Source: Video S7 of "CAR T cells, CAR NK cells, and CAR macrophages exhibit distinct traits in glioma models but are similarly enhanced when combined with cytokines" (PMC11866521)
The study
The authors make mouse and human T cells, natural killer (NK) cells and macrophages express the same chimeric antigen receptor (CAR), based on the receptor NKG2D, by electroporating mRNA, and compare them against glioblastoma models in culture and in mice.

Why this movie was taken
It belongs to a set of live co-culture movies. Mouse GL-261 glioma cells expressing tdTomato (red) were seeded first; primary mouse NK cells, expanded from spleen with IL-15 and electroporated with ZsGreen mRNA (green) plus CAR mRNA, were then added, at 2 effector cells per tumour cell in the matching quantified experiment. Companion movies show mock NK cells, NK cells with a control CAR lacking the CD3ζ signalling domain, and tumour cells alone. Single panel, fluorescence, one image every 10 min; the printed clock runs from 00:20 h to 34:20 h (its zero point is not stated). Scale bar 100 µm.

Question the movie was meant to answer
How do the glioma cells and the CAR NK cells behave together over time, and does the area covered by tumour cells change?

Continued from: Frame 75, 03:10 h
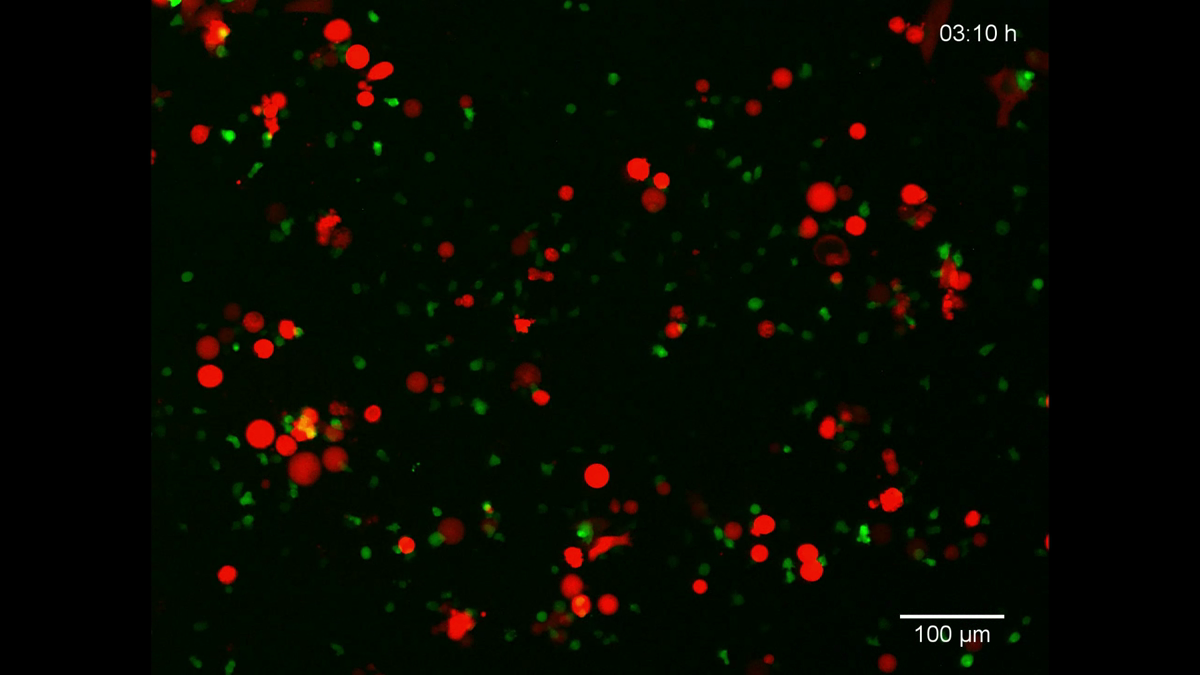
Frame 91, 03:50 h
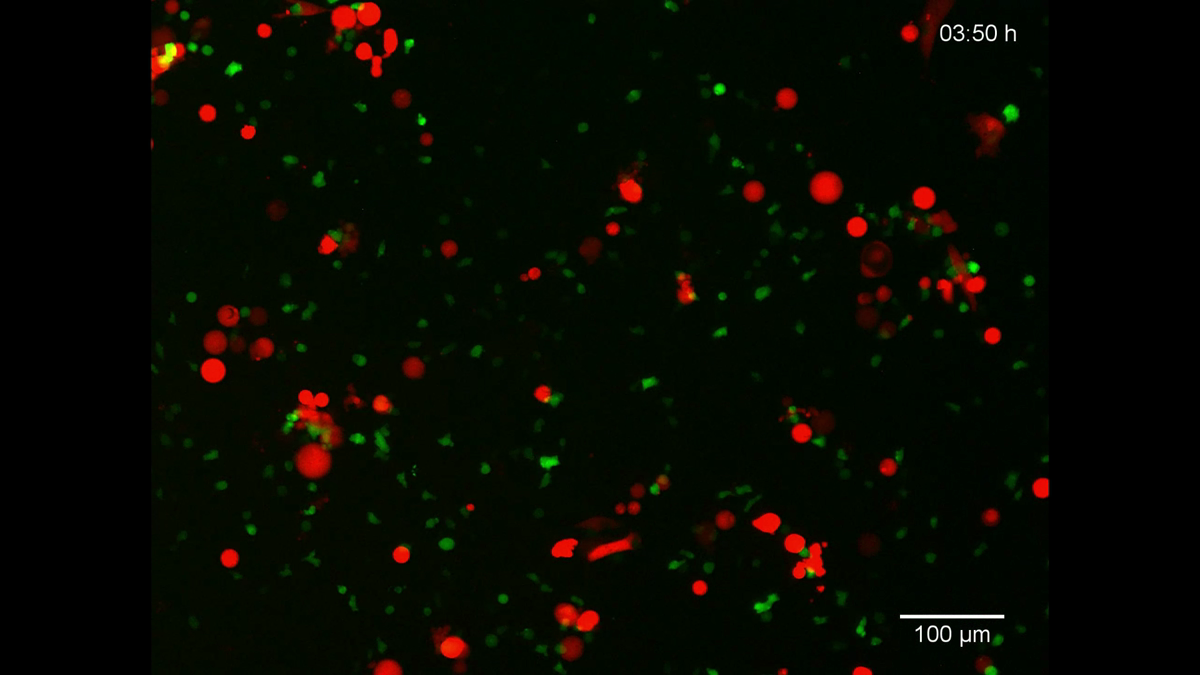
The glioma cells are now disappearing mainly as whole bodies, with swelling ending in loss while NK cells keep killing. In the large NK-held cluster, the biggest bright sphere was gone by 03:30, and two of its neighbours were lost or reduced to faint remains by 03:50. Two dim ballooned cells vanished separately, by 03:40 and 03:50; the second left a denser companion in place beside an NK cell. That staggered loss suggests each swollen membrane fails on its own schedule, although no haze distinguishes lysis from detachment.

Rounding is not always the end of blebbing: one of two touching smooth spheres broke into beads around an NK cell, while its partner stayed smooth. The dim flat cell that carried a bright NK cell at 03:10 stayed spread until at least 03:30, then contracted into a ragged body by 03:50, supporting a delay between contact and collapse. A hollow, ringed body persists, probably a vacuolated or partly emptied cell. At least two elongated cells still hold out.

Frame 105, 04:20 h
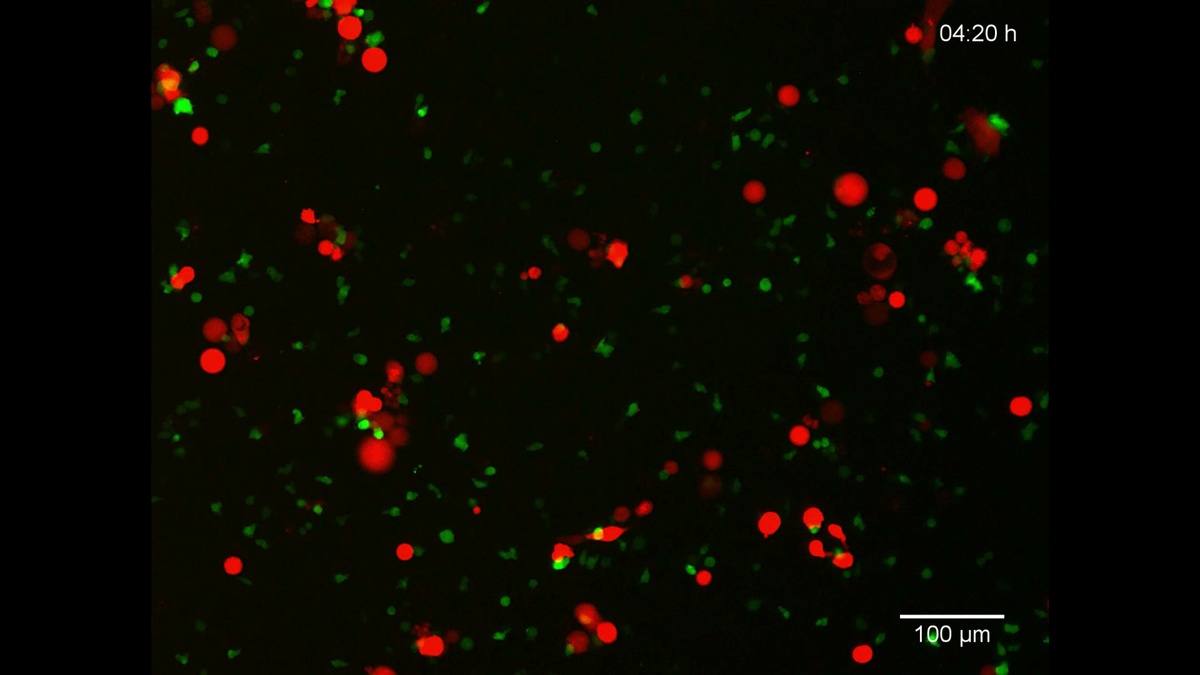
The NK cells are engaging the last elongated glioma cells, while dead cells are lost or come loose. One long rod-shaped cell drew into a wedge with a trailing process by 04:10 and had an NK cell on it by 04:20. On the flank, the elongated cell among NK cells collapsed into beads by 04:00, then separated into round bodies. Another dim elongated cell stays spread.

One small sphere faded over 20 min almost in place and was gone by 04:20. Gradual tdTomato leakage would explain this better than drift, so some membranes probably fail slowly rather than in one burst. However, intact spheres, and even the large NK-held cluster as a whole, have shifted tens of micrometres, showing weak attachment; other disappearances could be transport.

The ragged cell with the bright NK cell smoothed and elongated again by 04:10, so its contraction was not yet the final collapse suggested at 03:50.

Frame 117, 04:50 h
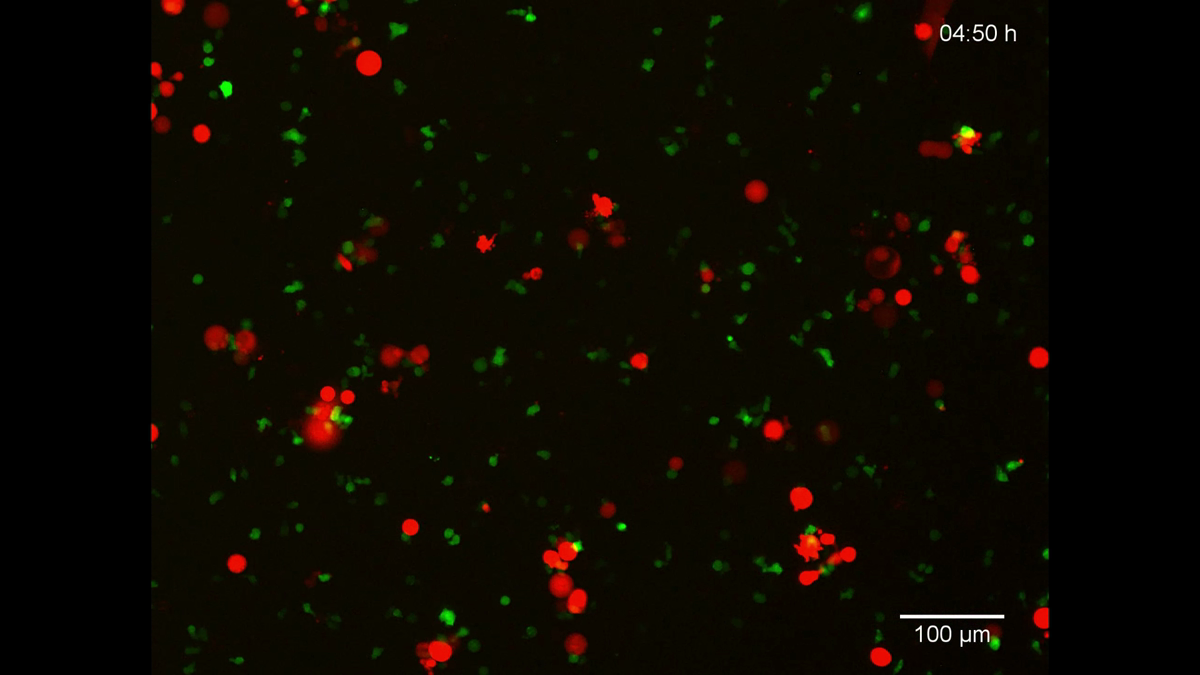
The NK cells are completing the killing of the last spread glioma cells. The cell that had re-spread under its bright NK cell held until 04:30, collapsed by 04:40 and is now a blebbed cluster with an NK cell still on it. That reversal therefore only delayed death; earlier contraction may have been a sublethal hit, with repeated hits adding up. The wedge-shaped cell drew in its process by 04:30 and joins a group of round bodies.

A smooth sphere with NK contact in the lower cluster apparently resumed blebbing into a spiky body, so smoothness does not always mean the cortex has failed.

The largest isolated sphere and a bright neighbour were gone by 04:30; two other spheres disappeared by 04:50, without visible haze. Lysis is plausible, but a spiky body apparently travelled over 100 µm, so transport remains possible. One dim elongated cell at the field edge still holds out.

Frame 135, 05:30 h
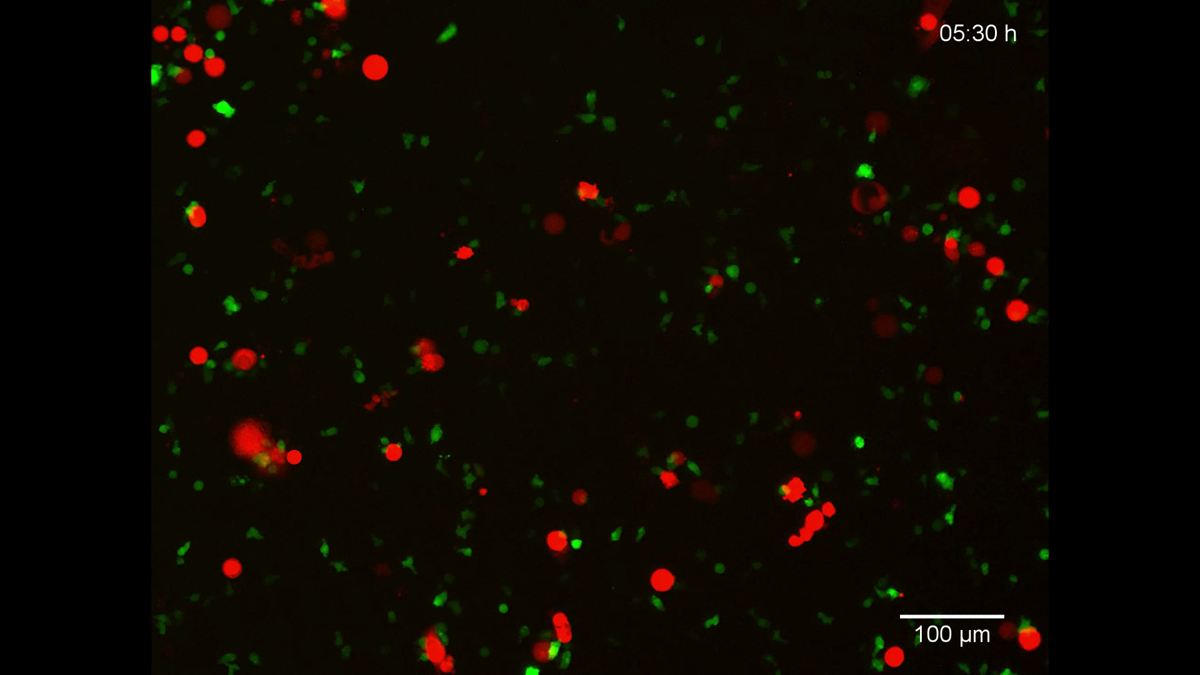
The co-culture has largely shifted from killing attached cells to clearing and redistributing the dead, with no spread glioma regrowth visible. The last blebbed victim on the upper flank smoothed into a sphere by 05:20. Its bright NK cell had let go and by 05:30 lay beside the hollow ringed body. This is probably the same cell, judging by its brightness; release after target death would free it for serial killing, but that next contact may be with a corpse.

The dead cells are barely anchored. The large NK-held cluster pivoted by 05:10 with its swollen body still attached, then lost one small sphere by 05:20. An intact sphere apparently left the lower-flank group and travelled about 150 µm, so transport must explain some earlier disappearances and falling area cannot be read as lysis alone. The spiky body there seems to have smoothed again, suggesting late, reversible cortical activity. The dim wedge-shaped cell at the upper edge persists.

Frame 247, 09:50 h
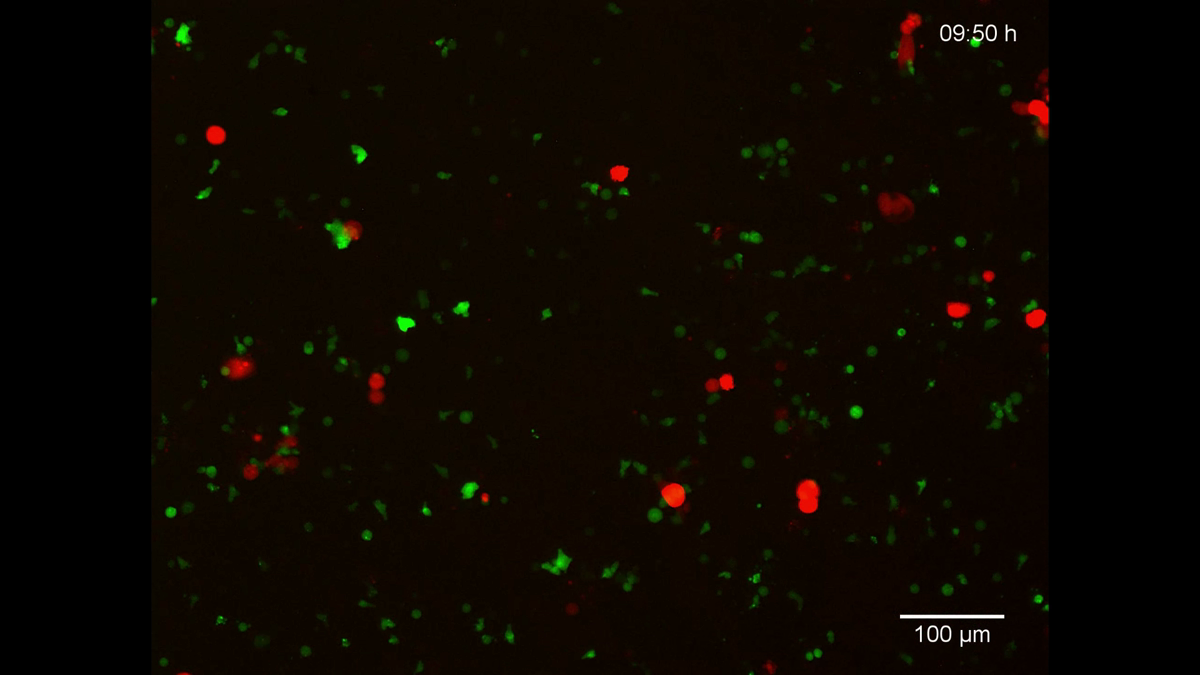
The NK cells have removed most of the glioma layer, leaving tumour-covered area near a tenth of its start, but one attached cell still resists. The wedge-shaped cell at the upper edge kept its flat form until 07:50. A bright rounded mass then appeared over its upper end at 08:00 and blebbed until 08:30, and a shorter, smooth, narrow cell lay beneath it by 08:40 with NK cells at its base. The round lobes above are probably a second, dying cell, although a partial, sublethal collapse of the wedge itself is also possible.

The swollen body in the large NK-held cluster kept its tdTomato for hours, then vanished between 07:40 and 07:50, leaving faint scraps among NK cells. That fits abrupt rupture better than slow leakage, though detachment remains possible. Signal in the tdTomato channel has also risen across the open substrate, as it does with mock NK cells but not in the tumour-only companion movie, so dye released by lysed cells may be collecting in the medium unless display scaling differs. The hollow ringed body has endured, now shrunken and folded.

Bright NK cells still visit already rounded bodies, so they are probably not avoiding corpses. NK cells overall are only beginning to round up, with typical ZsGreen brightness and movement little changed, so the slower killing probably reflects scarce targets more than failing NK cells.

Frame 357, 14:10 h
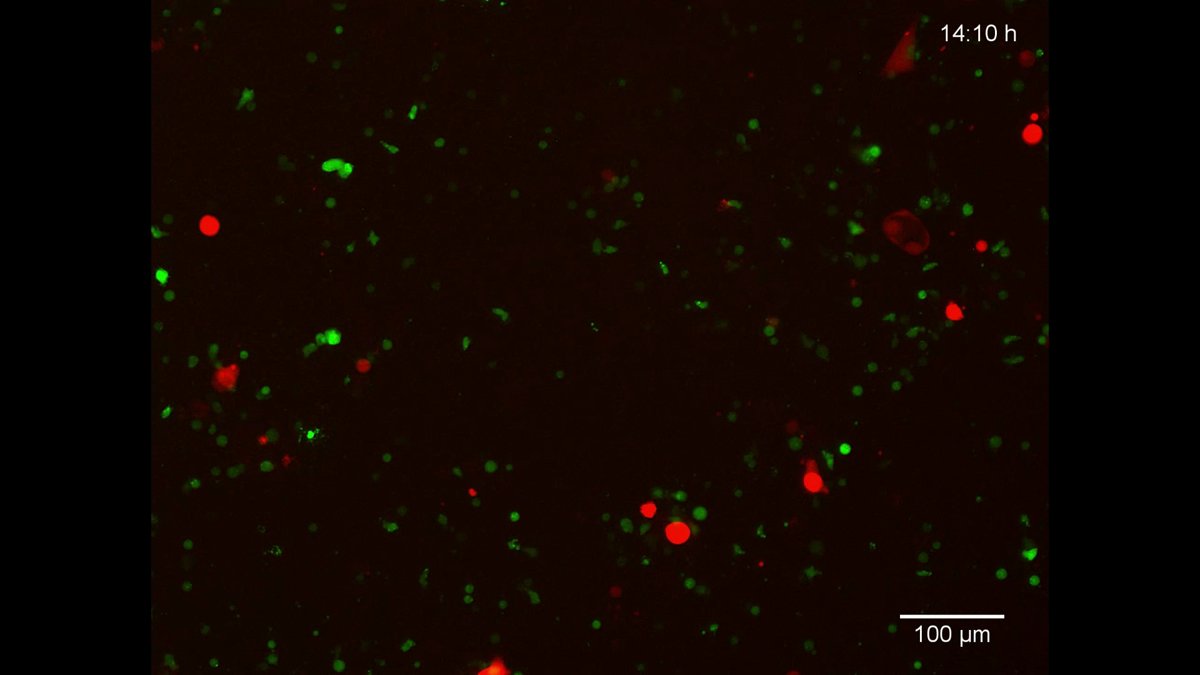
The co-culture is now slowly clearing corpses, but a few glioma cells are holding out or recovering. The upper-edge cell stayed narrow, was free of the round lobes by about 12:10 and flattened into a broad triangle by 14:10 with NK cells still touching it, so its adhesions work.

In the lower right group, one of two smooth spheres was gone by 12:10. The other elongated at 12:20, became ragged and two-lobed by 12:40, looked like two touching bodies at 13:30 to 13:40, then merged and put out short processes by 14:10. Division whose daughters failed to separate would produce that sequence, although violent blebbing followed by recovery is possible; renewed spreading shows a living cell either way. A second bright cell nearby tapered and extended at both ends by 14:00 with an NK cell at its tip, then rounded again by 14:10.

The hollow ringed body refilled into a thin-walled ovoid holding round inclusions, probably a vacuolated cell whose membrane still limits water and solutes.

Elsewhere loss continues. The long-lived knobbly body in the upper middle was bright until 13:20, then dimmed in place within 20 min with NK cells on it, which fits tdTomato leakage. Many NK cells are now round, move less and a few look speckled, as dying cells would. Killing capacity is probably waning, although the scarcity of targets also limits new kills.

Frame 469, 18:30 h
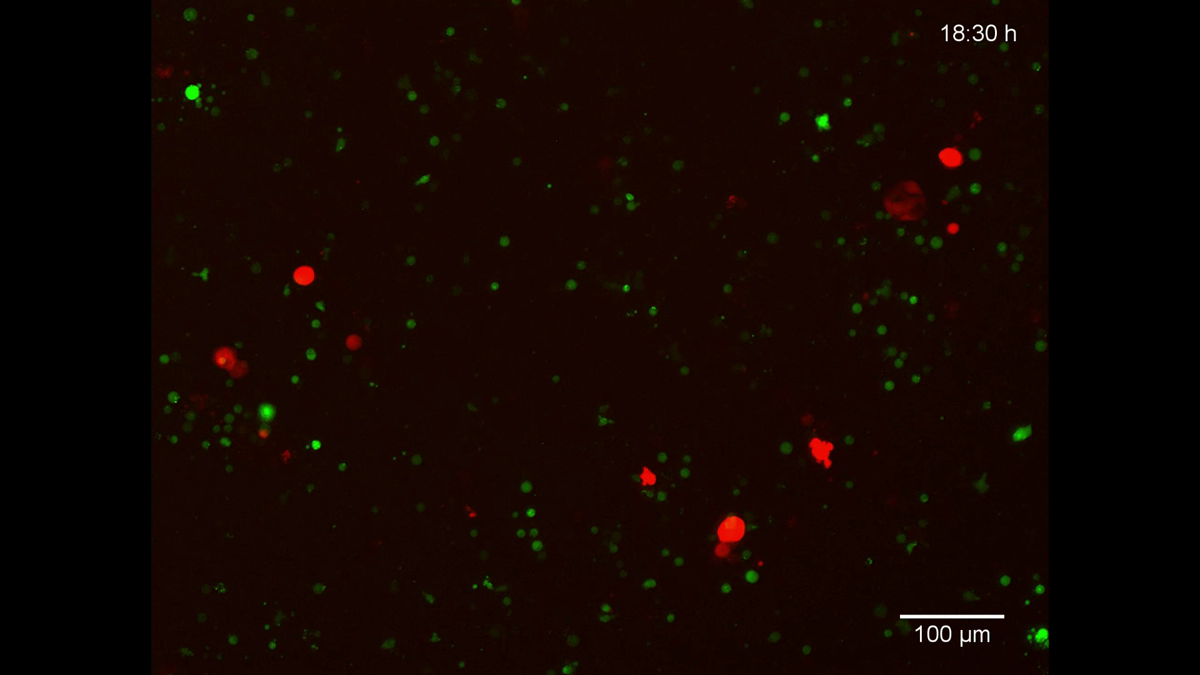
The few surviving glioma cells can still recover their shape, but recovery is not lasting. In the lower right group, the cell that had been two-lobed elongated by 14:40, spread into a broad triangle by 16:20 and turned its long axis by 17:00, so it had working adhesions and cytoskeleton. It rounded at 17:20, was a blebbed body with a dim NK cell at its edge by 17:40, and is now lobed. That NK cell may have killed it, although delayed death from earlier damage is possible. A brighter, round NK cell nearby barely moved and never visibly touched it.

The upper-edge cell drew into a spindle with NK cells touching it from 15:00, rounded at 15:30 and carried an NK cell at its edge until it blebbed all over at 16:10. By 16:20 it was gone from well inside the field, leaving a small fragment. Late NK killing ending in lysis fits best, though detachment is possible. The ringed body persists.

Most NK cells are now small spheres that move much less between images, and one bright one has fragments around it, suggesting that it is dying. The same rounding runs on a similar timetable in the mock and signalling-deficient companion movies, so CAR signalling is not needed for it; exhausted targets or failing culture support are likelier. Attack capacity is probably shrinking, but no tumour regrowth is visible.

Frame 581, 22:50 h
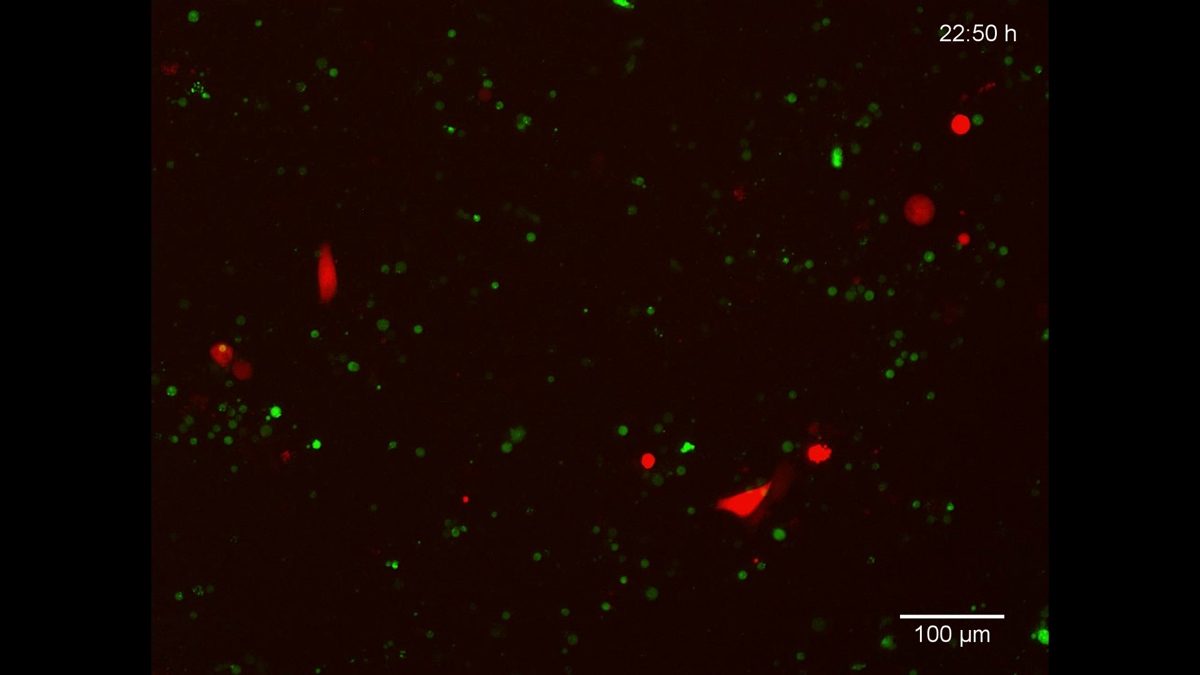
A few rounded glioma cells are proving alive, so the surviving population may be starting to recover. On the left flank, a sphere that had stayed smooth for many hours split into two clean spheres between 19:00 and 19:10. Both blebbed until about 19:40, as dividing cells often do while they separate. One flattened from 20:00 while the other stayed round against it, and by 21:50 a single broad spindle lay there. Mitosis fits this order well; the single spindle could be two overlapping daughters or a refused, binucleate cell. Long rounding therefore does not by itself mark a corpse.

The large bright sphere in the lower right group also spread, by 18:50, then elongated and became a triangle beside a dim flat partner. Nearby, the cell that blebbed at 17:40 was beaded at 20:00 and then compacted, while the ringed body crumpled, then refilled into a smooth sphere by 21:40, probably through vacuole and water exchange.

The bright NK cell with fragments broke into specks, supporting its death. Most NK cells remain small and round, but a few bright ones still change shape and move, so killing capacity is reduced, not gone.

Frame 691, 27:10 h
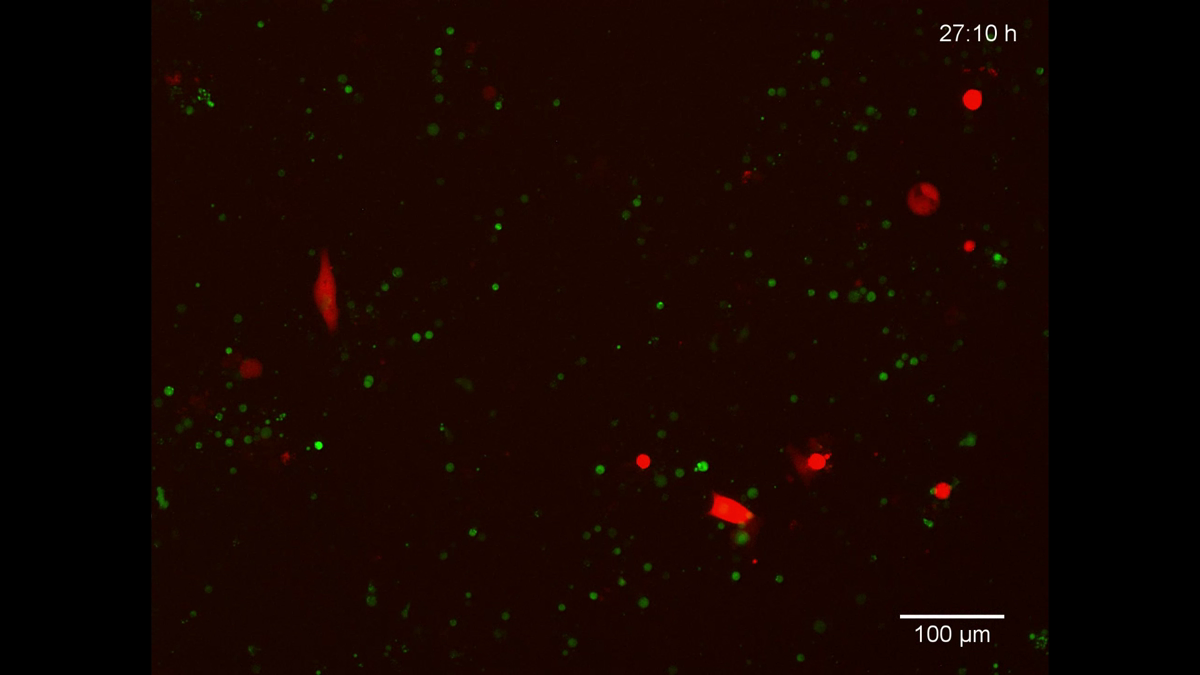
The few living glioma cells are holding on and moving, while the NK cell attack keeps weakening. The left-flank spindle has lengthened and stayed attached. In the lower right group, the bright triangular cell kept a thin process to its dim partner until 23:30, then retracted it by 24:10 and became blocky. It has stayed that way for three hours with an NK cell at or near its end, so contact no longer predicts prompt collapse. Depleted granules or failing NK cells could explain this; loss of the CAR is a weaker explanation, because mock NK cells clear tumour cells in the companion movie. The dim partner narrowed, apparently moved to the beaded body by 25:40, compacted, then fanned out by 27:10, suggesting working adhesions.

One more body on the left flank, with a small ZsGreen body lying over it, began to dim at 24:20. By 24:40 it was a wide, faint ghost in the same place, which faded out over the next 40 min. Gradual tdTomato loss without transport is good evidence that a membrane failed slowly. The ringed body regained dark cavities, supporting vacuole cycling. A bright sphere appeared by 24:10, probably by drift, so it is not regrowth.

One bright NK cell broke into specks by 24:50 and others have left. Most of those remaining are small, round and nearly stationary.

